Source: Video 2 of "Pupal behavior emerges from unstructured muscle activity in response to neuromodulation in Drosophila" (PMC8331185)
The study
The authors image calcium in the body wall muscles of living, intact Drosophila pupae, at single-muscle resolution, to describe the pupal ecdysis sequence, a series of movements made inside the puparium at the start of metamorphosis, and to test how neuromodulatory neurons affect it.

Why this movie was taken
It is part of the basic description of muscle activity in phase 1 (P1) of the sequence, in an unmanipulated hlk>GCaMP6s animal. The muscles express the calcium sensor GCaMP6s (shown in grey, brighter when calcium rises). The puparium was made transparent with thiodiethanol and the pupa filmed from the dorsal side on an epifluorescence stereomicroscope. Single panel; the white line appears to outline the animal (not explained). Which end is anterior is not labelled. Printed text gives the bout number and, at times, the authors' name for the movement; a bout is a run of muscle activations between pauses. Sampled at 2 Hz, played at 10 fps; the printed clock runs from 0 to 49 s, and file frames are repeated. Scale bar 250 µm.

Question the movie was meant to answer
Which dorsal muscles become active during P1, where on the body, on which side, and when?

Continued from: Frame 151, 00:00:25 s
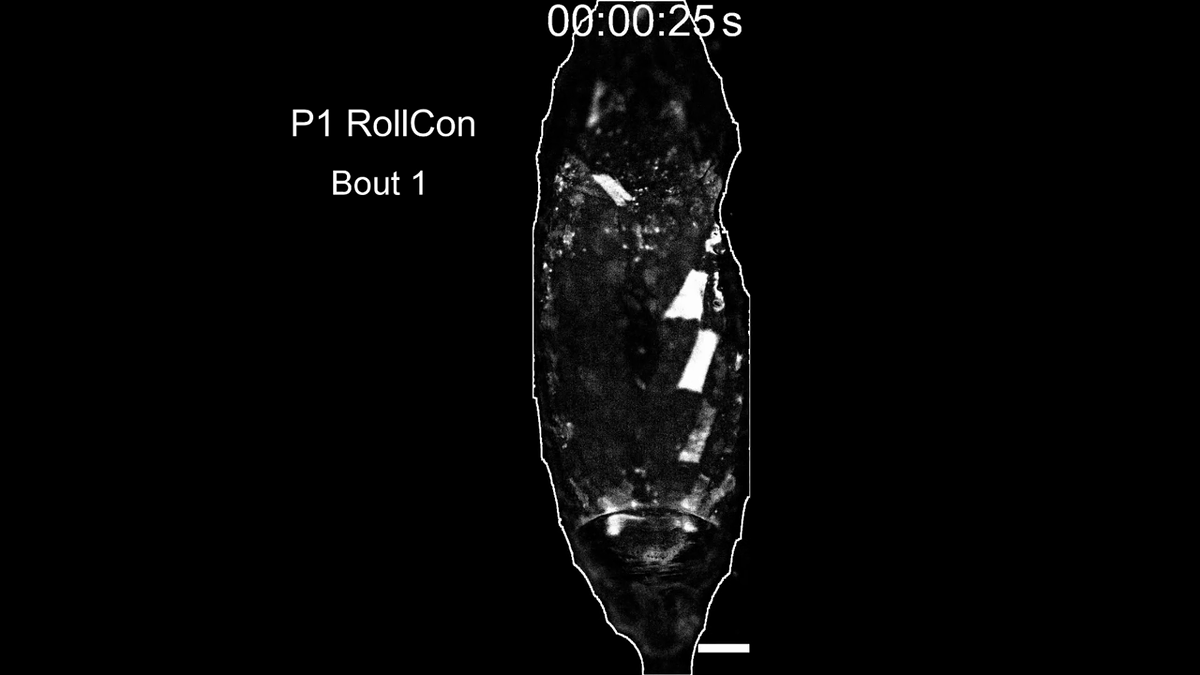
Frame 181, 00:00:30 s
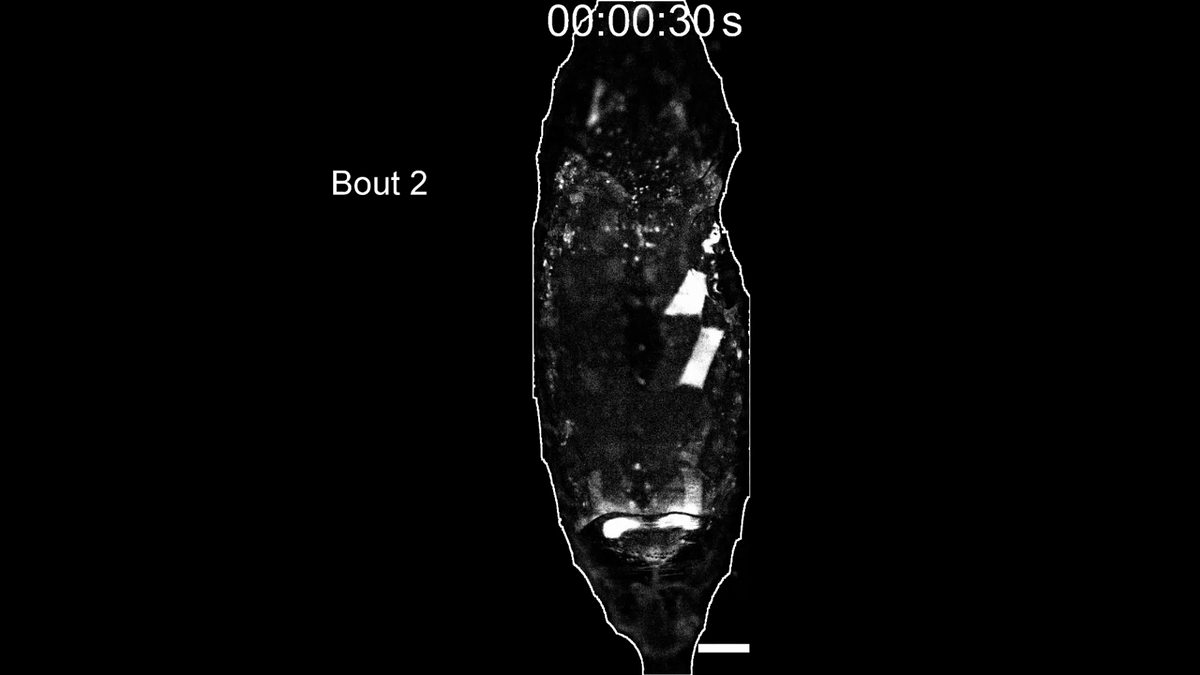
The pupa starts bout 2 before bout 1's rolling contraction has cleared. Near the terminal edge, a paired muscle signal rises on both flanks by 29-30 s, forming bands that run forward from the crease, stronger on the rolling side. This resembles the bilateral start of the first lift, so the posterior motor circuits are probably being re-engaged. The crease also flattens, consistent with renewed shortening there. The light beyond it strengthens throughout, ahead of the bands; that weakens the reflection-only reading, since terminal muscle may contribute, though a changing reflective gap remains possible.

The rolling wave has so far reached its third segment in the dorsal muscles visible here. That muscle stays saturated, while the second strap only begins to dim by 30 s, and their rear edges creep slightly forward. The first strap fades almost to background, so calcium clears from the rear forward, in the order of recruitment.

The anterior oblique fiber on the other flank also fades, mostly from 26 to 29 s, without passing activity to a visible neighbour. If that flank's activity was the front of an earlier wave, the wave has now run out of dorsal muscle to recruit or lost its drive.

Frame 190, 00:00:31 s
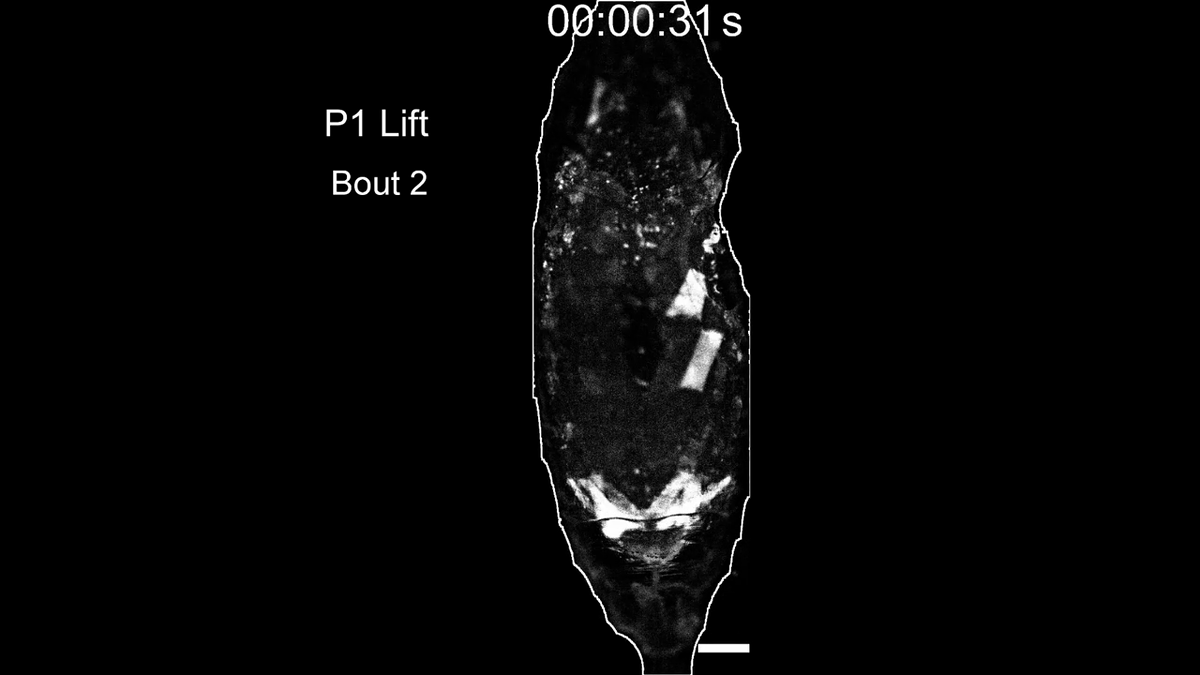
The pupa launches its second lift with a fast, nearly symmetric recruitment of terminal muscles. The paired bands seen at 30 s are slightly stronger on the rolling flank at first, then within about half a second GCaMP6s jumps on both sides, as medial fibers and thin lateral oblique fibers join them. By 31 s each flank holds a fan of active fibers converging toward the midline. In the first lift the opposite flank led, so the leading side is apparently not fixed; shared bilateral drive to the posterior motor circuits is likely.

The crease flattens and dips at its centre, while a midline spot and the wave's second strap shift slightly rearward, consistent with terminal shortening pulling on the abdomen. The next segment's straps have not been re-recruited.

Meanwhile the second strap dims further and the third-segment muscle finally loses calcium in patches. The old rolling contraction is thus probably clearing from these segments while the new lift builds, so successive motor programs overlap in calcium signal.

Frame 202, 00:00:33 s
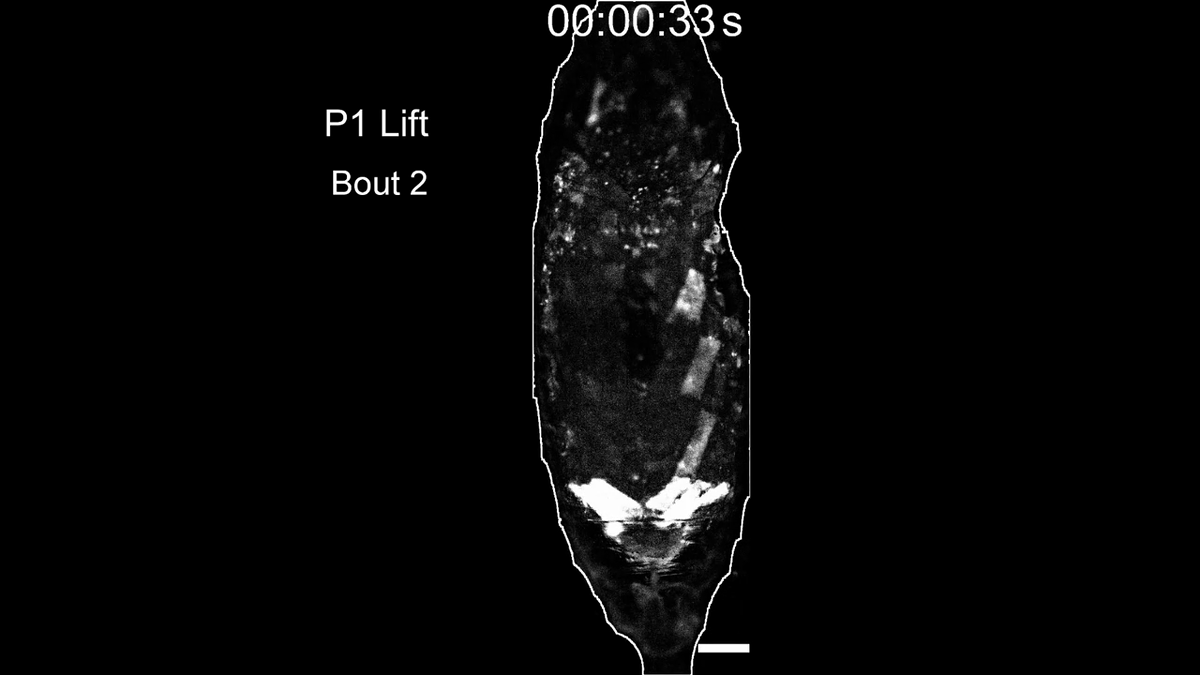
The second lift now spreads one segment forward, as the first one did, but on the opposite flank. The strap just ahead of the terminal muscles, which had almost cleared after the rolling contraction, regains GCaMP6s signal from about 32 s along most of its length, while its counterpart stays dark. In the first lift the other flank's strap activated first, which supports the view that the leading side can switch between bouts. The strap is still far from saturated and stays long, so its motor drive is probably just beginning.

The terminal fans fill in as gaps between their fibers close, more completely on the flank opposite the strap, and most reach saturation on both sides. The crease straightens, consistent with continued terminal shortening.

Farther forward, the second strap and third-segment muscle lose much of their signal, the strap ahead, while they shift slightly rearward. They are probably relaxing and being pulled by the terminal contraction; the newly active strap may add to that pull.

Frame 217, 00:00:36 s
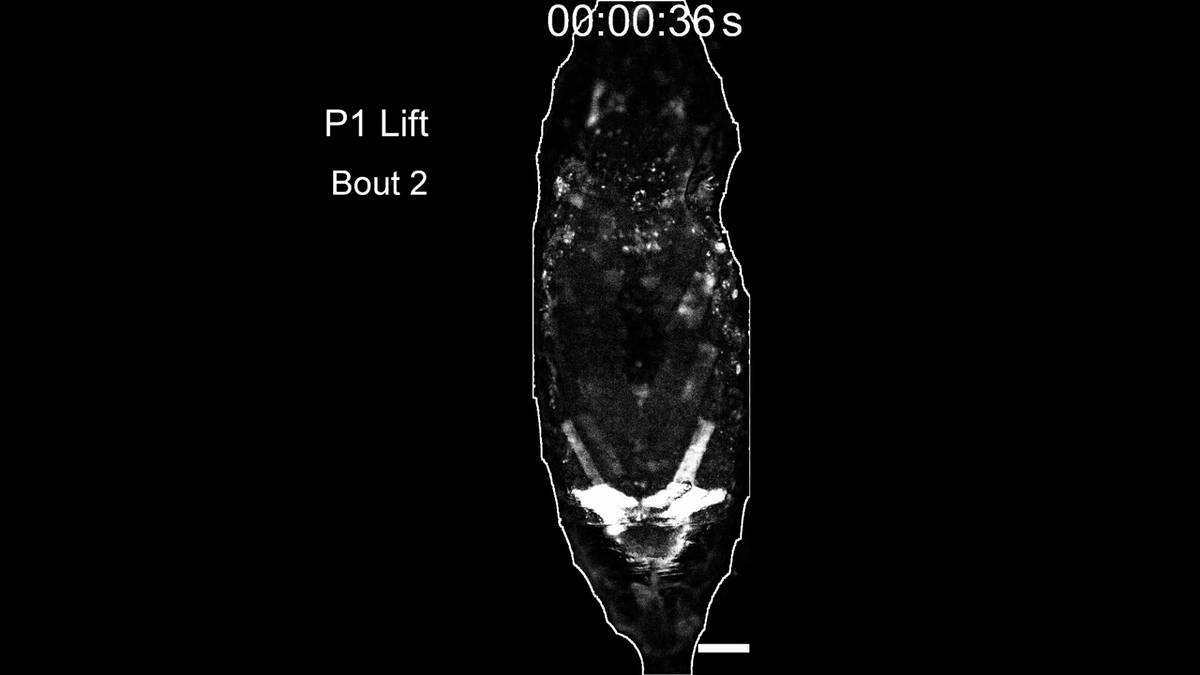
The second lift becomes bilateral one segment ahead of the terminal muscles. The strap that led keeps gaining GCaMP6s signal to become strongly bright by 35 s, and its counterpart starts along its length at about 34 s, roughly 2 s behind, reaching moderate brightness by 36 s. A fainter, parallel fiber just medial to that late strap also emerges, probably a weakly recruited neighbour. The delay suggests shared drive that reaches one hemisegment first or more strongly. In the first lift the leading strap lost calcium as its partner rose, whereas here both are active together so far.

The terminal muscles stay saturated while their forward edges and the straps shift rearward, consistent with continued shortening that pulls the abdomen back.

Farther forward, the second strap fades almost to background and the third-segment muscle clears unevenly, leaving bright patches. Neither is re-recruited, so the old rolling contraction is nearly over in these two segments and the lift remains confined to the rear.

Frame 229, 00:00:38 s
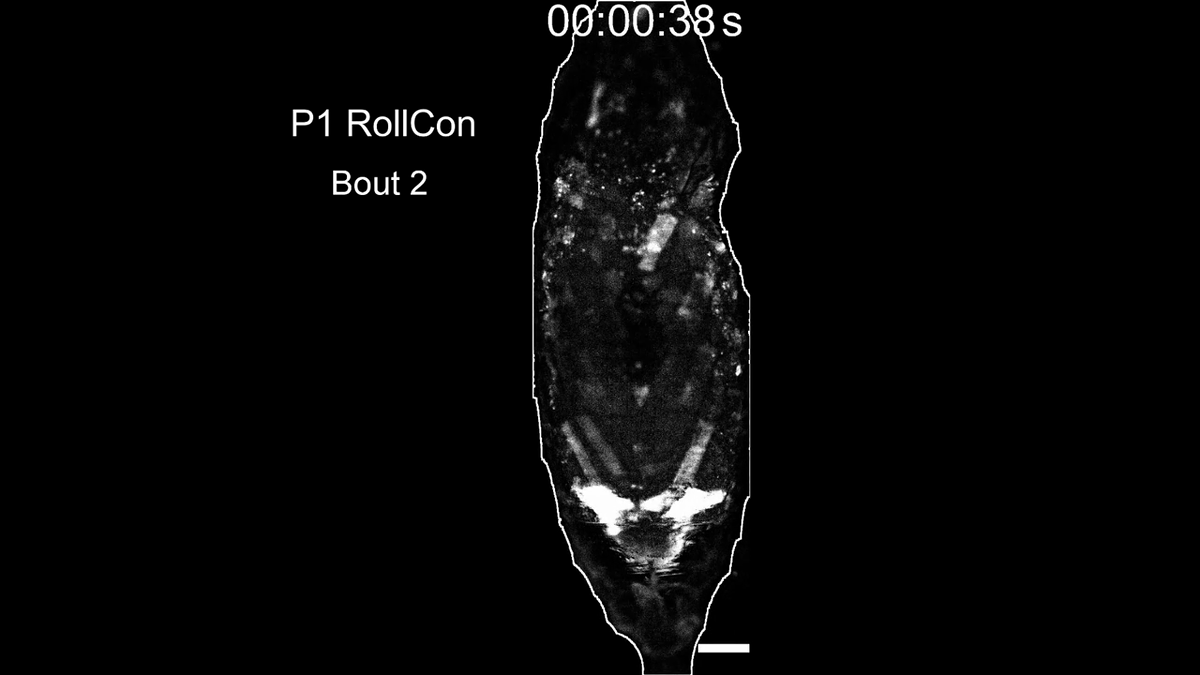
The pupa moves from its second lift into another rolling contraction as drive shifts away from both lift straps. The strap that led loses much of its GCaMP6s signal between about 36 and 38 s, and its partner dims too, while the parallel fiber medial to that partner gains calcium. This side bias may foreshadow a roll on the flank opposite bout 1's, but no forward wave is visible yet. The terminal muscles remain saturated.

Near the presumed anterior end, a block-shaped muscle beside the midline begins to brighten at about 37 s and is clearly active by 38 s, without a match across the midline. It lies just ahead of bout 1's third segment and on the same flank, while the two muscles behind it are nearly clear. It is probably the next step of bout 1's wave, arriving after the rear has begun a new bout; a lateral-view P1 bout from this study also keeps its anterior muscles active as the rear restarts. The one-sided anterior activity at the start of bout 1 would then be the front of an earlier wave on the other flank, as expected if rolls alternate sides (PMC5720592). The delay of about 16 s from the third segment is long, however, so a separate anterior drive is not excluded.

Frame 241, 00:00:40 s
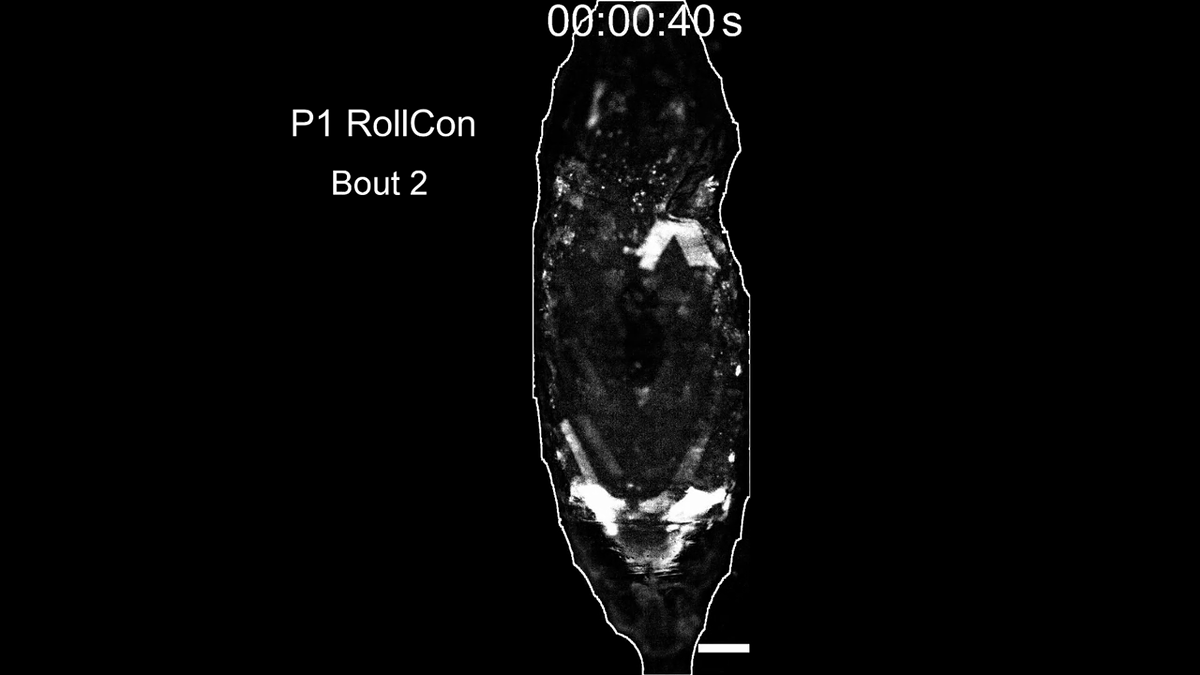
The pupa's second rolling contraction now favours the flank opposite bout 1's roll. The lateral strap there reverses its decline and regains GCaMP6s signal from about 39 s, so motor drive is returning to it. The parallel fiber just medial to it fades slightly, so neighbours in one hemisegment are again driven separately. Across the midline, the strap that led the lift continues to lose calcium. A faint oblique band also appears one segment forward on the newly favoured flank. It may be the first step of a wave, but it is too weak to be sure.

Near the presumed anterior end, the block muscle nears saturation and a second muscle lateral to it, angled the other way, brightens from about 38.5 s. The two converge at their forward ends, where a crease sharpens, consistent with shortening. Their opposite-side counterparts stay dark. Bout 1's wave thus probably contracts a further segment on its own flank while the rear begins to roll on the other. The terminal muscles largely remain saturated, but both groups dim medially.

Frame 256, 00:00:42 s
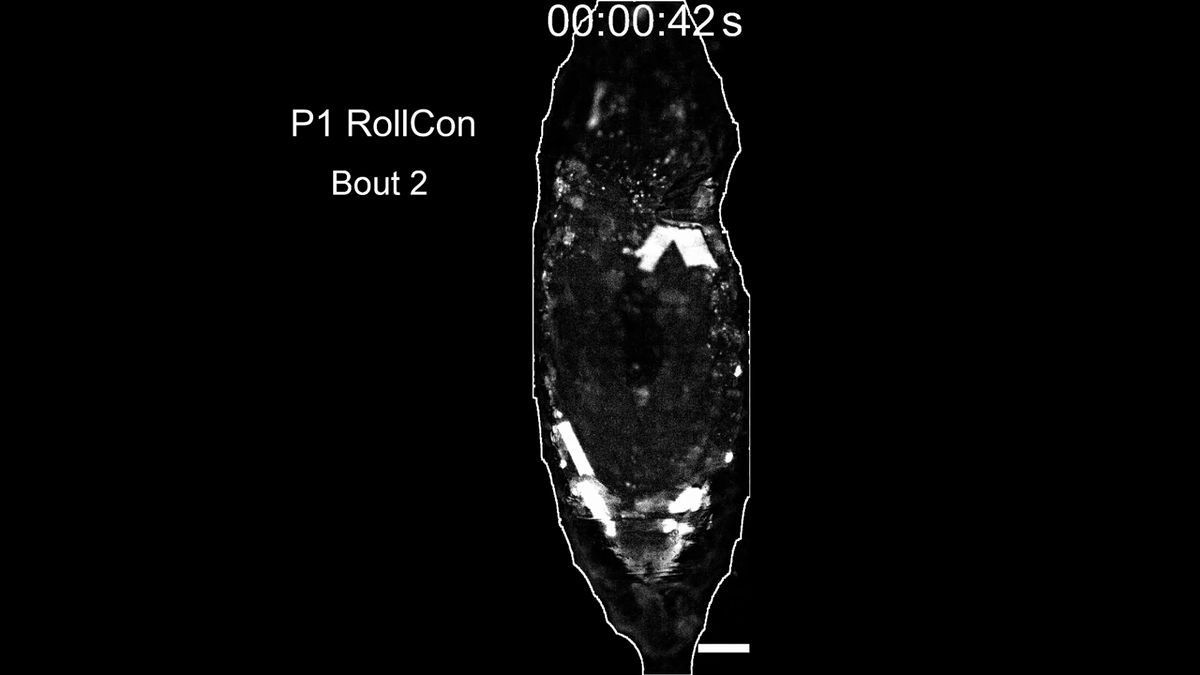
The second rolling contraction is now established on the flank opposite bout 1's roll. GCaMP6s in its lateral strap climbs to saturation by about 41 s, while the strap across the midline and the parallel medial fiber fade almost to background. In both bouts, the favoured strap was the one that trailed in the preceding lift. The faint oblique band one segment forward also fades, so it was not the start of a wave, and the roll remains at its first strap.

On the favoured flank, the terminal group's forward medial part dims, leaving a bright column in line with the strap, consistent with drive to one side's longitudinal muscles. The opposite terminal group abruptly pulls in from its lateral edge at about 42 s, probably as the abdomen turns or folds. Bout 1's similar retraction was on the rolling flank, so this sign does not identify the roll's side.

The anterior pair opposite the strap is now fully active. Two one-sided contractions therefore coexist, one at each end and on opposite flanks, as expected if bout 1's wave is finishing while bout 2's begins.

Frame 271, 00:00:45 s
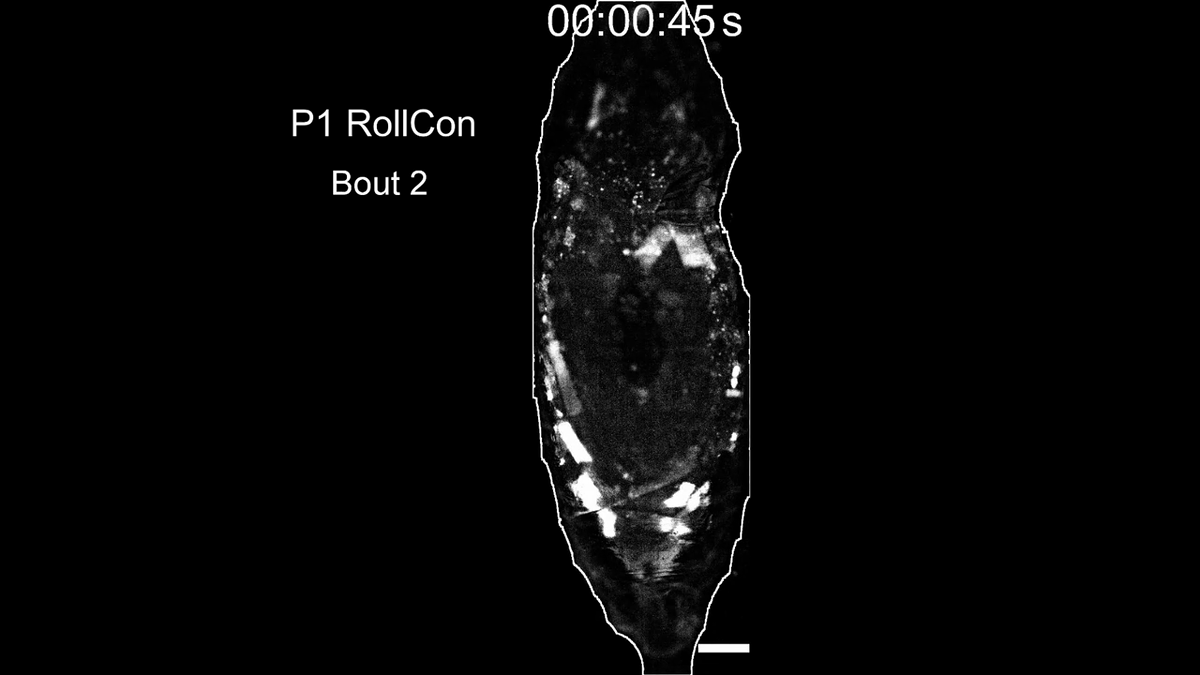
The second rolling contraction takes its first clear step forward, so this bout repeats bout 1's one-sided wave on the opposite flank. In the segment ahead of the saturated strap, a long muscle begins to gain GCaMP6s signal at about 43 s and is moderately bright by 45 s, forward end first, while its counterpart stays dark. It starts about 4 s after its rear neighbour's rise, sooner than the roughly 6 s of bout 1's first step, which suggests mirrored segmental circuits whose timing is not fixed.

The rear strap stays saturated as its rear end draws forward, so it is shortening. A crease splits the terminal muscles behind it. Across the midline, medial terminal signal fades and a faint oblique band emerges, either weakly active muscle or a fold turned into view by the roll.

The anterior pair dims from about 43-44 s, the medial muscle, which lit first, falling faster. Calcium is thus clearing at the probable front of bout 1's wave while bout 2's wave is still near the rear.

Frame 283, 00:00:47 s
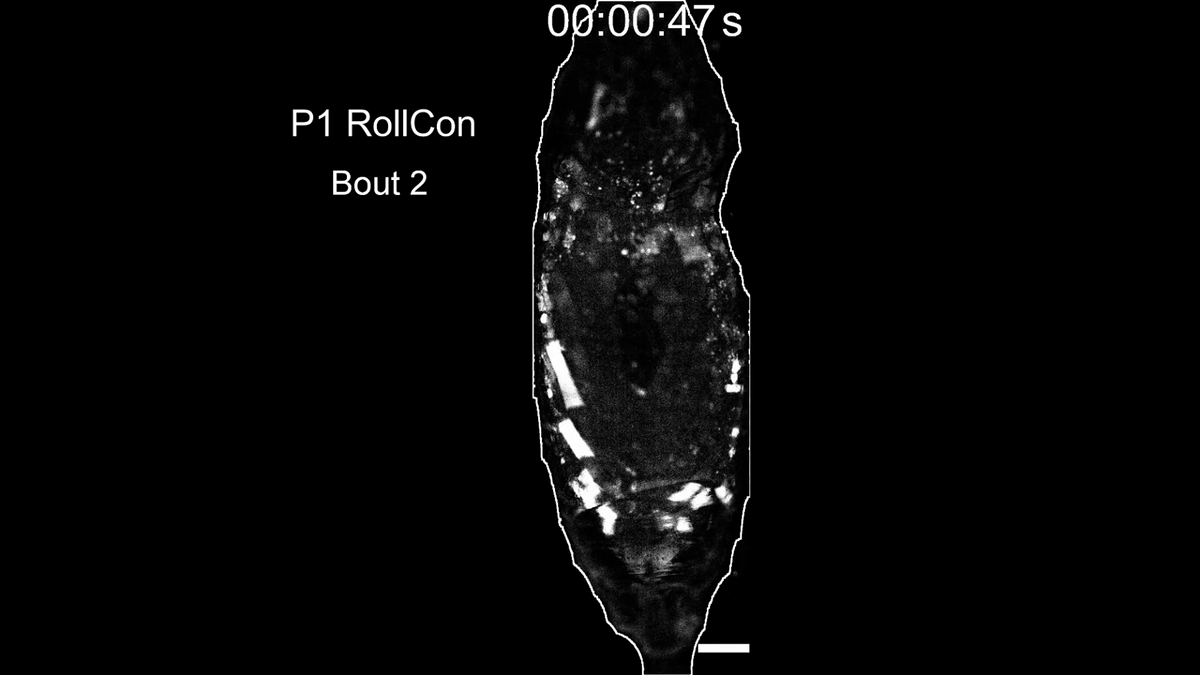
The second rolling contraction completes its first forward step and may be starting the next. The long muscle ahead of the first strap gains GCaMP6s signal from its forward end toward its rear, saturating along nearly its whole length by 47 s. Its forward end stays put while its rear end is drawn forward, so it is now shortening. The still-saturated first strap shifts forward with it, consistent with the series pull seen in bout 1. Counterparts across the midline stay dark. A very faint patch emerges one segment farther forward on the same flank by 46-47 s, just as its rear neighbour saturates. Bout 1's third segment was recruited at the same stage, but this signal is still too weak to confirm.

Across the midline, the oblique band thins and swings more transverse, as either a fold or a muscle displaced by the roll would. A bright lateral patch joins that terminal group at 47 s, either newly recruited or turned into view. The anterior pair has lost most of its signal, so the probable front of bout 1's wave is releasing while the new wave advances.

